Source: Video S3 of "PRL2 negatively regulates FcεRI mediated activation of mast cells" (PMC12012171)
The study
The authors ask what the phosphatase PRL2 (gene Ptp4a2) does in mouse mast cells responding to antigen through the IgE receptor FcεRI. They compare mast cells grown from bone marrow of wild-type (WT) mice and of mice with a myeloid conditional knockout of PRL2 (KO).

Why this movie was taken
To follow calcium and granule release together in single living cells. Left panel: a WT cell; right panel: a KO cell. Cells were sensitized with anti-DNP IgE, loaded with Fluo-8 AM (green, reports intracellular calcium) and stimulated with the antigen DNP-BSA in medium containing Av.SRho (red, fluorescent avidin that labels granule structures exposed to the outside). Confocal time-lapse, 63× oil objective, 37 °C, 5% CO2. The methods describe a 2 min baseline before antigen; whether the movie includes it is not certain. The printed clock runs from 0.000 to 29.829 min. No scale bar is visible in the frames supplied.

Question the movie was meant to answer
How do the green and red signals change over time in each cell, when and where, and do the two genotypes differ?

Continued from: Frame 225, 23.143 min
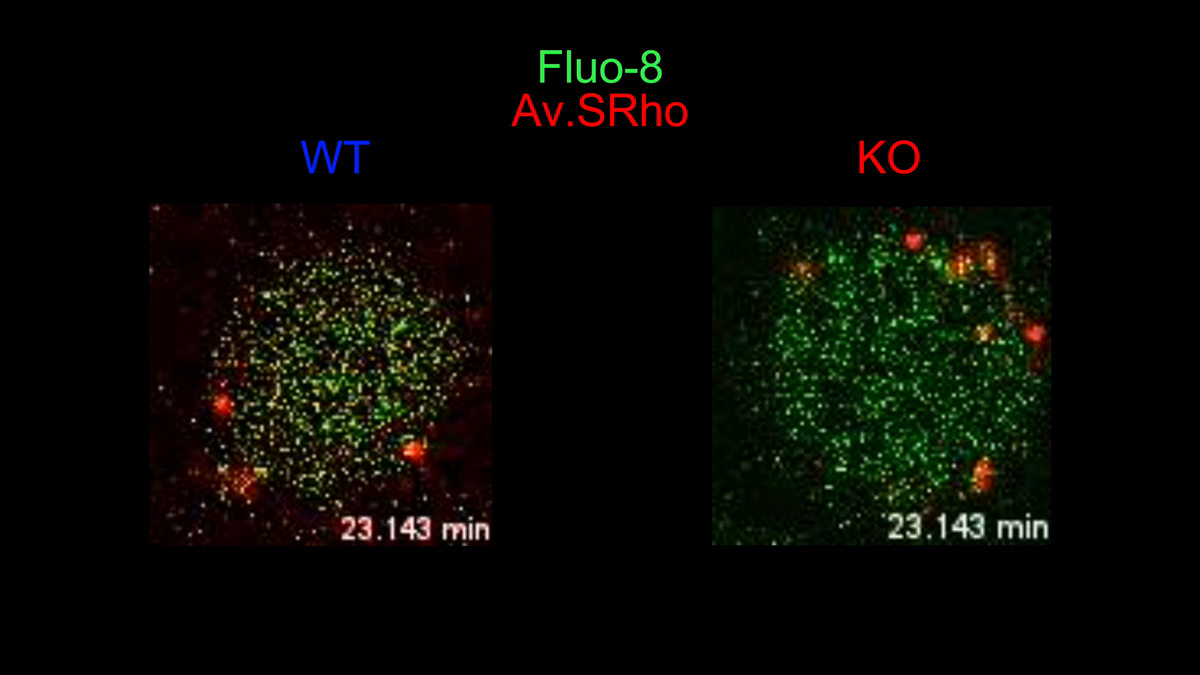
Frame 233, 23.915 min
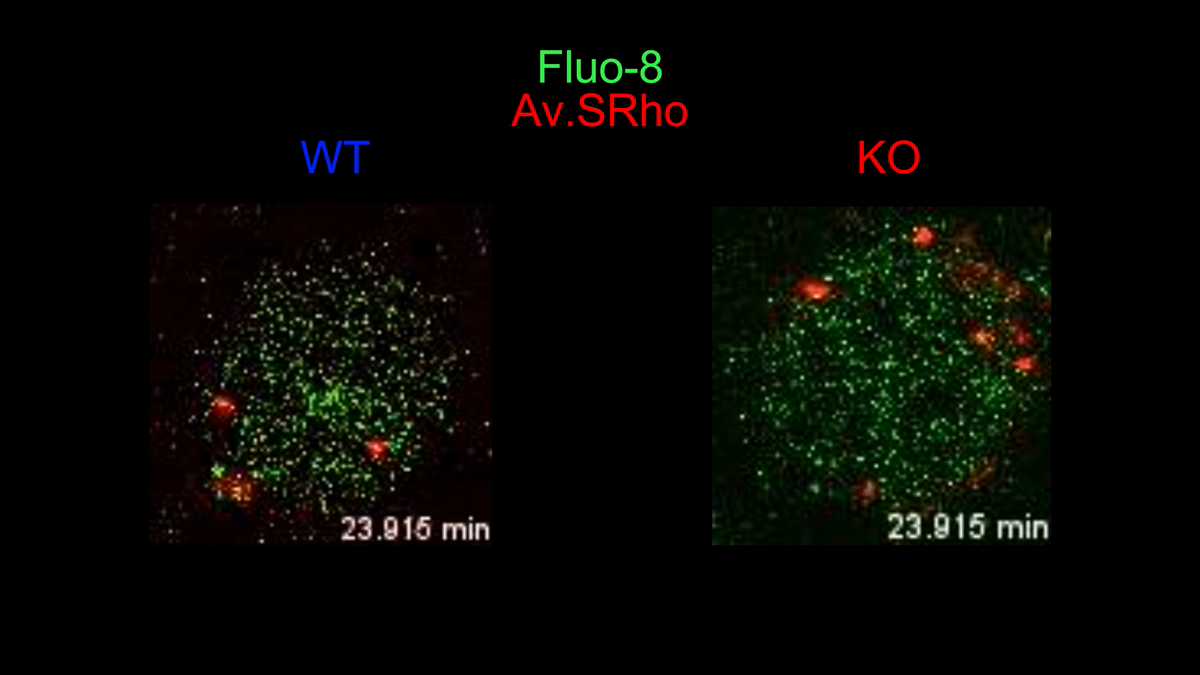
The WT cell probably keeps its exposed granule matrices attached while one travels across its surface. The Av.SRho spot on its lower margin moves progressively inside the Fluo-8 outline by 23.915 min, while the site above the older cluster, now lasting, barely moves. Stage drift cannot explain this; membrane flow, rolling of the matrix over the cell or re-uptake could. Fluo-8 specks recur beside the older cluster from 23.401 min, perhaps a thin process or local calcium. The Av.SRho speckle across the interior recedes, supporting noise or bleed-through.

In the KO cell, exposed matrix at the upper edge spreads along the margin and becomes diffuse by 23.915 min, as swelling or dispersal would produce, though defocus remains possible. The far-upper site brightens sharply at 23.658 min and stays bright, from more exposure or a focus shift. The top and flank sites persist, the lower-flank site fades and a weak basal signal returns.

Fluo-8 stays on its raised plateau in both cells, with no further rise; the WT central focus only re-forms intermittently.

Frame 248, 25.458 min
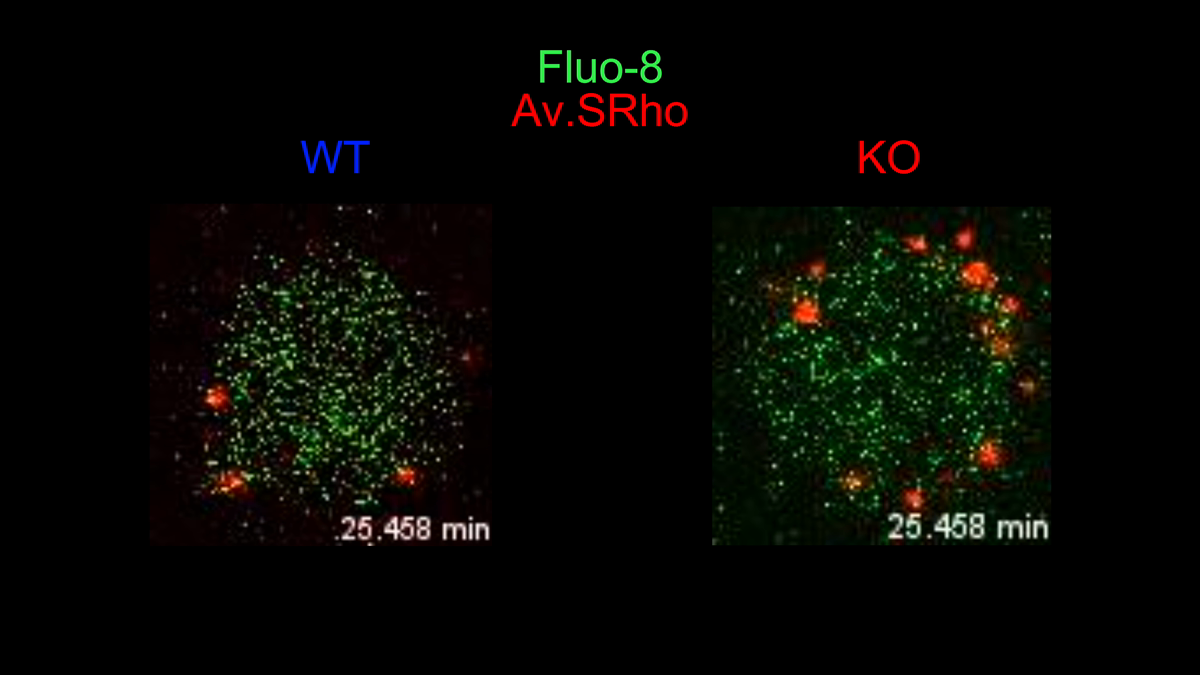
The KO cell now shows exposed granule matrix at many separate places, probably from continuing fusion, though some sites may be older ones returning to focus. The diffuse upper-edge Av.SRho signal resolves into a chain of discrete spots by 24.172 min that largely persists, so the spreading I read as possible swelling or dispersal was more likely defocus. A basal site becomes sharp at 24.944 min and stays. The far-upper signal separates into two spots by 25.201 min, as expected of neighbouring matrices moving apart. The lower-flank spot is bright only at 25.458 min, after weak, intermittent signal there.

The WT cell keeps its three sites. The spot that had moved inside the Fluo-8 outline returns to the lower margin, which argues against re-uptake and fits an attached matrix moving over the surface. A faint signal on its opposite flank recurs, but is too weak to count as a site.

Fluo-8 holds its raised plateau in both cells, with brief patches in KO and a loosening central focus in WT. Exposure remains more widespread in this KO cell without a resolved bulk calcium difference.

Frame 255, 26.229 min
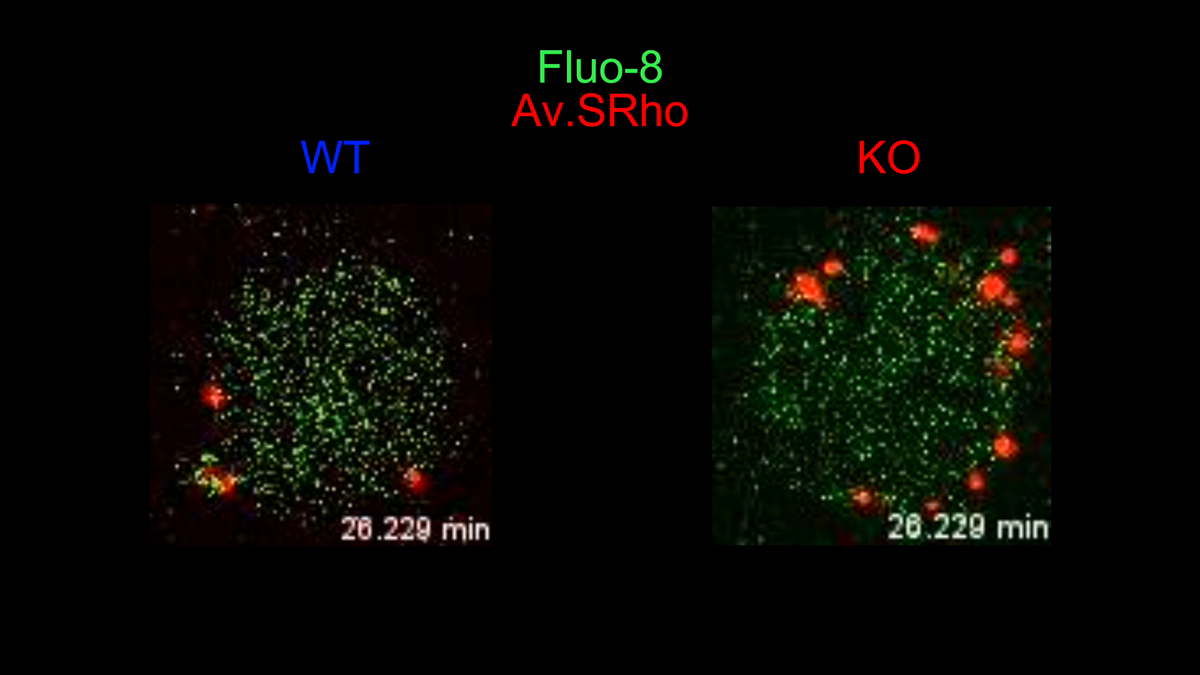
The KO cell probably exposes granule matrix at one more place and keeps nearly all its earlier sites. Av.SRho marks a lower-margin site between the lower-flank and basal spots; it is weak through 25.715 min, distinct by 25.972 min and still present at 26.229 min. The larger far-upper spot elongates and broadens while its small neighbour stays separate, as if adjacent matrices were coming into view or more matrix were exposed. The flank signal blurs at 25.972 min, then sharpens, so focus still contributes.

The sites shift in different directions, mostly outward, so stage drift alone cannot explain it. The cell may be spreading or swelling, or its wider equator may be entering focus, which could also reveal older sites.

The WT cell keeps its three sites, and its faint opposite-flank signal is lost, supporting my decision not to count it. Fluo-8 specks return beside the older cluster. Both cells stay on a similarly raised Fluo-8 plateau, so the visible contrast remains in exposure rather than bulk calcium.

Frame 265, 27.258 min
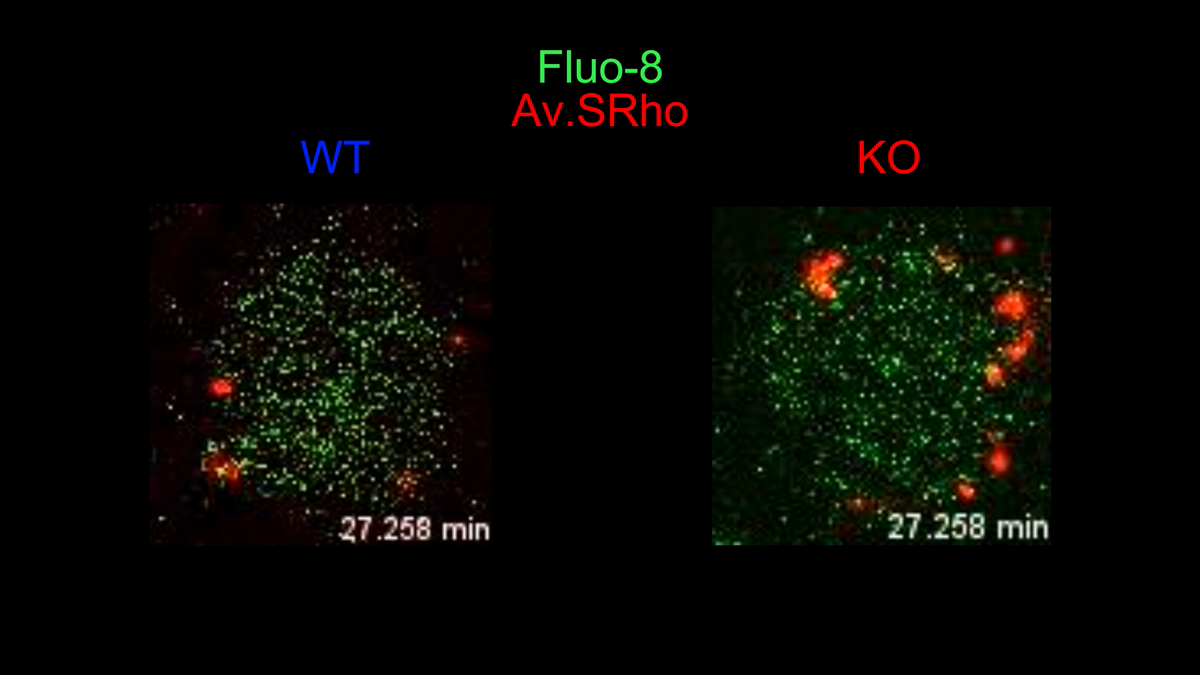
The KO cell probably keeps its exposed granule matrices while the surface carrying them turns slightly, so this interval looks more like rearrangement than clear new fusion. Av.SRho sites on the top, upper edge, lower flank and base broadly shift in the same sense around the margin, as a slowly rolling cell or flowing membrane would carry them. That weakens the spreading or swelling I proposed at 26.229 min. The far-upper pair joins into a crescent by 27.001 min, probably by neighbouring matrices coming together or overlapping in projection. The flank spots separate, then line up. The top and basal sites fade, through rotation out of the plane, defocus or matrix loss.

The WT cell keeps its left-flank site and older cluster, but the lower-margin spot turns faint at 27.258 min. The opposite-flank signal I had dismissed returns as a small spot, which could be a fourth site if it lasts.

Fluo-8 stays on its raised plateau in both cells with no new step, so exposed matrix remains in place while bulk calcium holds steady.

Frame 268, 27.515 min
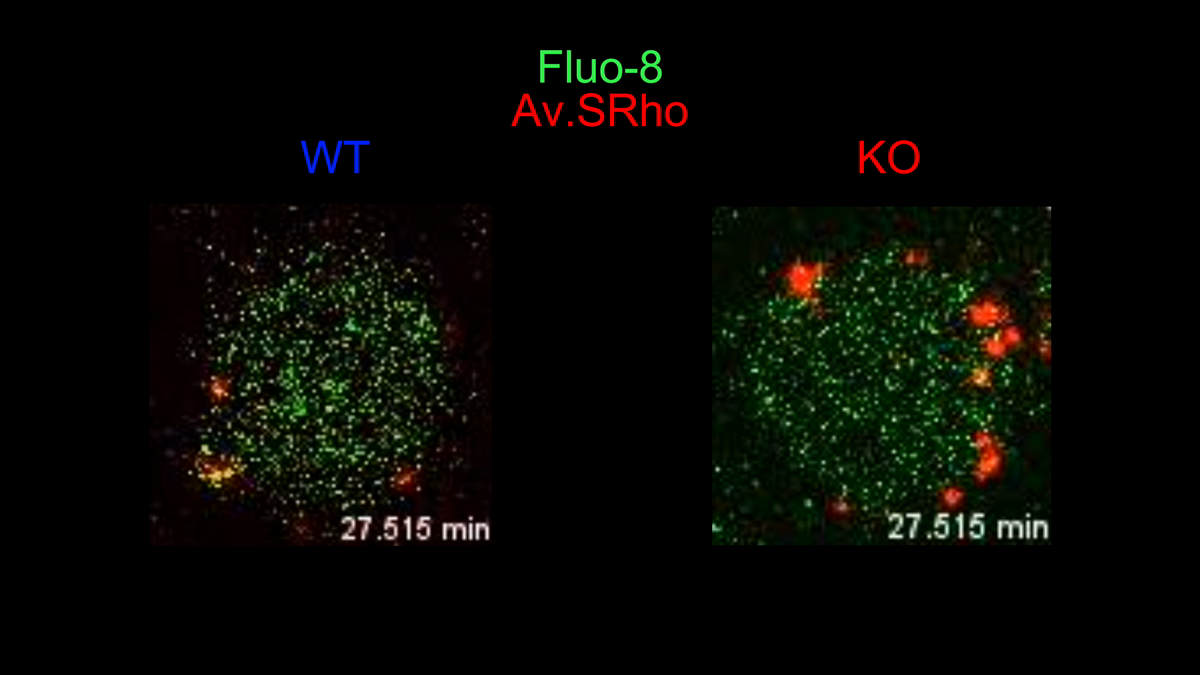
Both cells probably keep their exposed granule matrices attached here, with at most one more coming into view in the KO cell. Its Av.SRho sites and Fluo-8 outline shift mostly the same way by 27.515 min, so cell translation or stage drift fits this step better than the rolling I favoured at 27.258 min. Unequal shifts among sites still leave room for membrane flow. The far-upper crescent becomes compact, and an elongated flank signal resolves into two spots, as neighbouring matrices would when their angle to the plane changes. The lower-flank site gains a lobe where a faint speck lay before, from fresh exposure or an older matrix entering focus. An isolated spot outside the cell's upper margin disappears, so it may have been detached matrix or debris.

The WT lower-margin spot recovers, so its fading was probably defocus, while the left-flank spot dims. The opposite-flank signal nearly vanishes and does not qualify as a fourth site. The WT central Fluo-8 focus shifts slightly; both cells keep their calcium plateau without a further rise.

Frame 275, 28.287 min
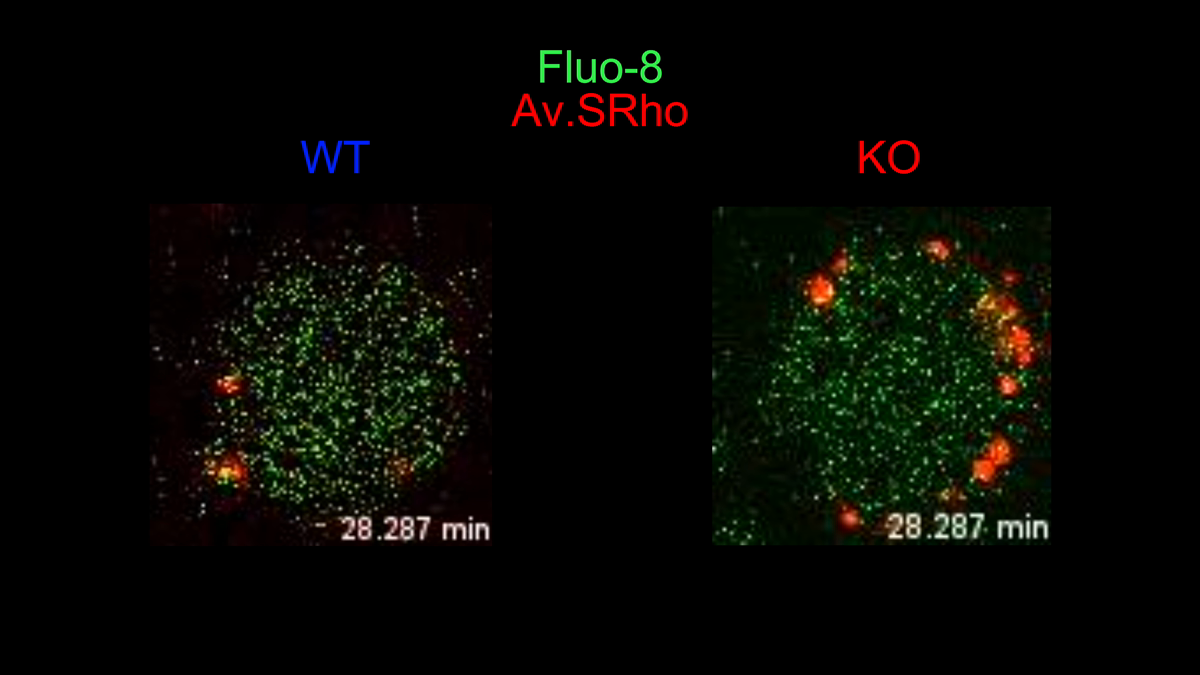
Both cells probably hold on to exposed granule matrix rather than opening clear new fusion sites. In the KO cell, the lobe added to the lower-flank Av.SRho signal separates by 28.029 min into a stable pair, so two neighbouring matrices lie there. The far-upper crescent likewise splits again into a large spot and a small neighbour, so its matrices had probably only overlapped. The upper-edge signal joins the flank pair at 27.772 min, then turns diffuse and weaker inside the margin while the pair stays bright. That matrix may have rolled over or under the cell, out of the plane, or begun to disperse. The top and basal sites sharpen as the lower-margin site fades, which fits tilt or focus better than fusion and loss.

The WT left-flank site and older cluster stay clear, while the lower-margin spot dims again. The WT central Fluo-8 focus vanishes, re-forms at 28.029 min and evens out by 28.287 min; both cells stay on their calcium plateau.

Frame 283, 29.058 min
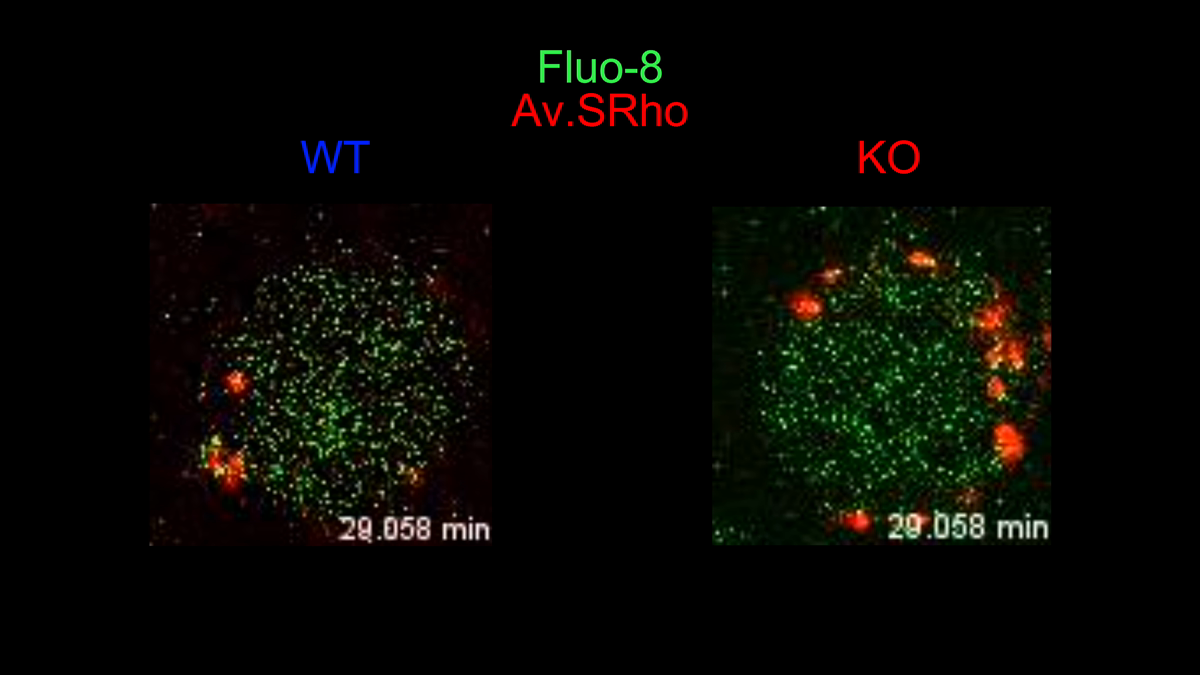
Both cells probably keep their exposed granule matrices, and the KO cell's surface turns slowly beneath or with them. By 29.058 min its top and far-upper Av.SRho sites have moved one way around the margin while the basal site moves the opposite way across and the lower-flank site moves up. Translation or stage drift alone cannot produce this, so rolling or membrane flow regains support, although the mid-flank sites do not follow neatly. The upper-edge signal becomes bright and compact again from 28.544 min, so its matrix had more likely left the plane than dispersed. The lower-flank pair I called stable joins into one elongated signal by 28.801 min, probably through overlap in projection. A second basal signal recurs, but the clock partly hides it.

The WT cell's older cluster resolves into two spots, probably neighbouring matrices, while the left-flank site persists and the lower-margin spot stays weak. A faint signal appears from 28.801 min on its opposite upper margin, above the place where the earlier flank signal came and went; it could be another matrix if it lasts. The lower-central Fluo-8 focus re-forms at 29.058 min; both cells stay on their calcium plateau.

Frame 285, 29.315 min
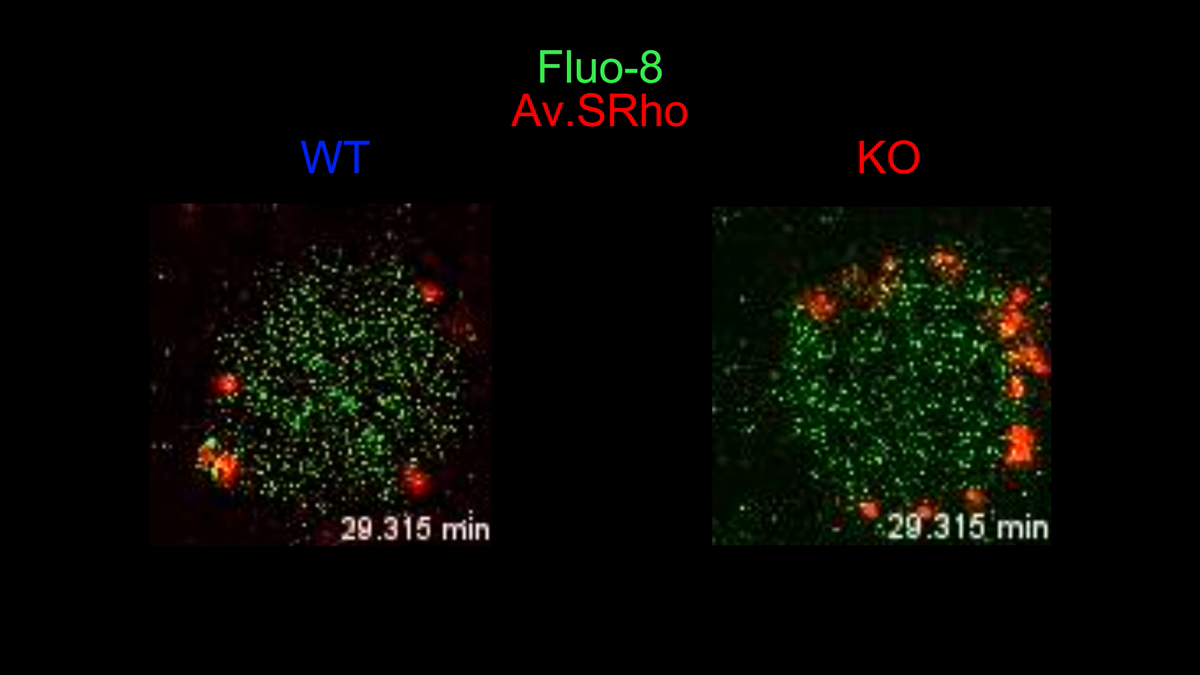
The WT cell probably has exposed granule matrix at a fourth place. The faint signal that began on its opposite upper margin at 28.801 min is a distinct Av.SRho spot at 29.315 min, after fresh fusion or as an older matrix comes into focus. It lies about a quarter of a cell diameter above the flank signal I had twice discounted, so it is probably a different site; that older signal seems to remain beside it as a faint haze. The lower-margin spot recovers too, so its dimness was probably defocus.

The KO cell keeps its exposed matrices. Most sites and the Fluo-8 outline shift the same way, so translation or stage drift explains this step better than the rolling I favoured at 29.058 min. The upper-edge signal resolves into two spots, and the lower-margin and second basal sites sharpen, probably older matrices entering focus. The small far-upper neighbour gives way to diffuse signal reaching toward the top site, perhaps out-of-focus matrix.

The WT Fluo-8 focus breaks into scattered patches, and both cells stay on their calcium plateau.

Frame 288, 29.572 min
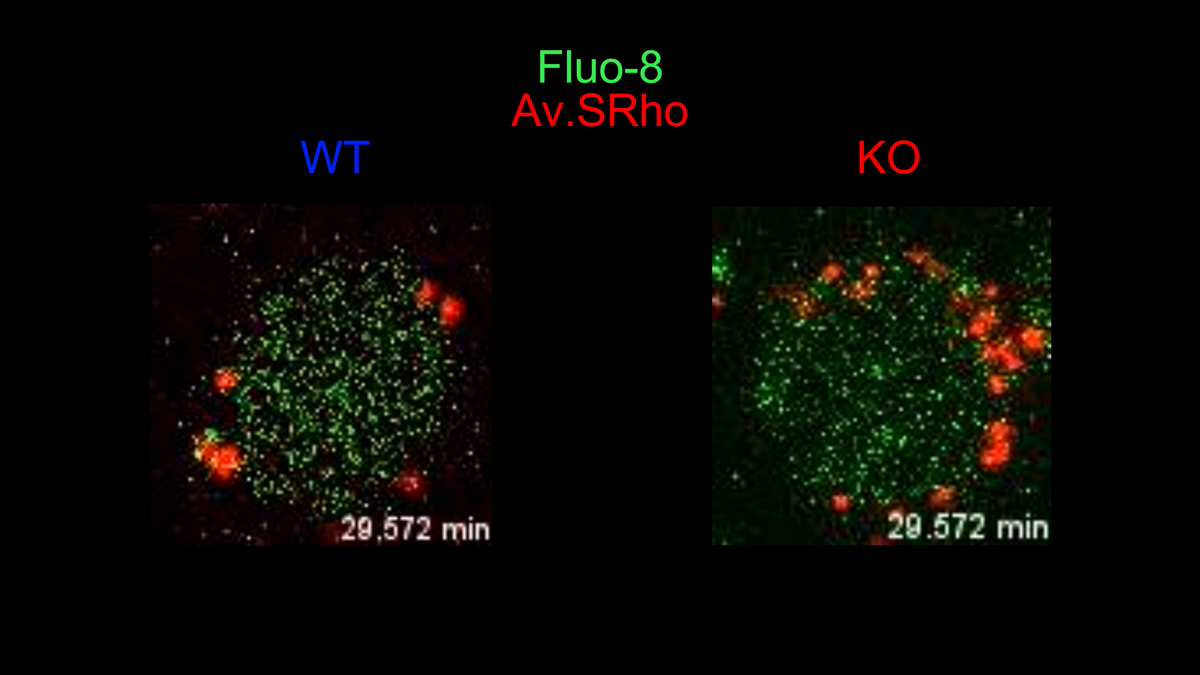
The WT cell probably holds two neighbouring exposed granule matrices on its opposite flank. The Av.SRho spot I proposed as a fourth site persists at 29.572 min, and the faint haze beside it, where the earlier intermittent flank signal lay, sharpens into a second bright spot. That is probably an older matrix entering focus, though fresh exposure is possible. The left-flank site and older cluster remain, while the lower-margin spot dims again.

The KO cell moves sideways with most of its sites, so translation or stage drift again fits best, with a focus change added. The diffuse far-upper signal resolves into small, discrete spots as the large spot beside it blurs, supporting out-of-focus matrices rather than sudden fusion. A bright spot outside the flank pair probably came from beyond the panel edge and may belong to a neighbour. Fluo-8 and Av.SRho signals at the opposite edge could also be a neighbouring cell.

WT Fluo-8 evens out, KO shows small patches, and both cells stay on their calcium plateau.

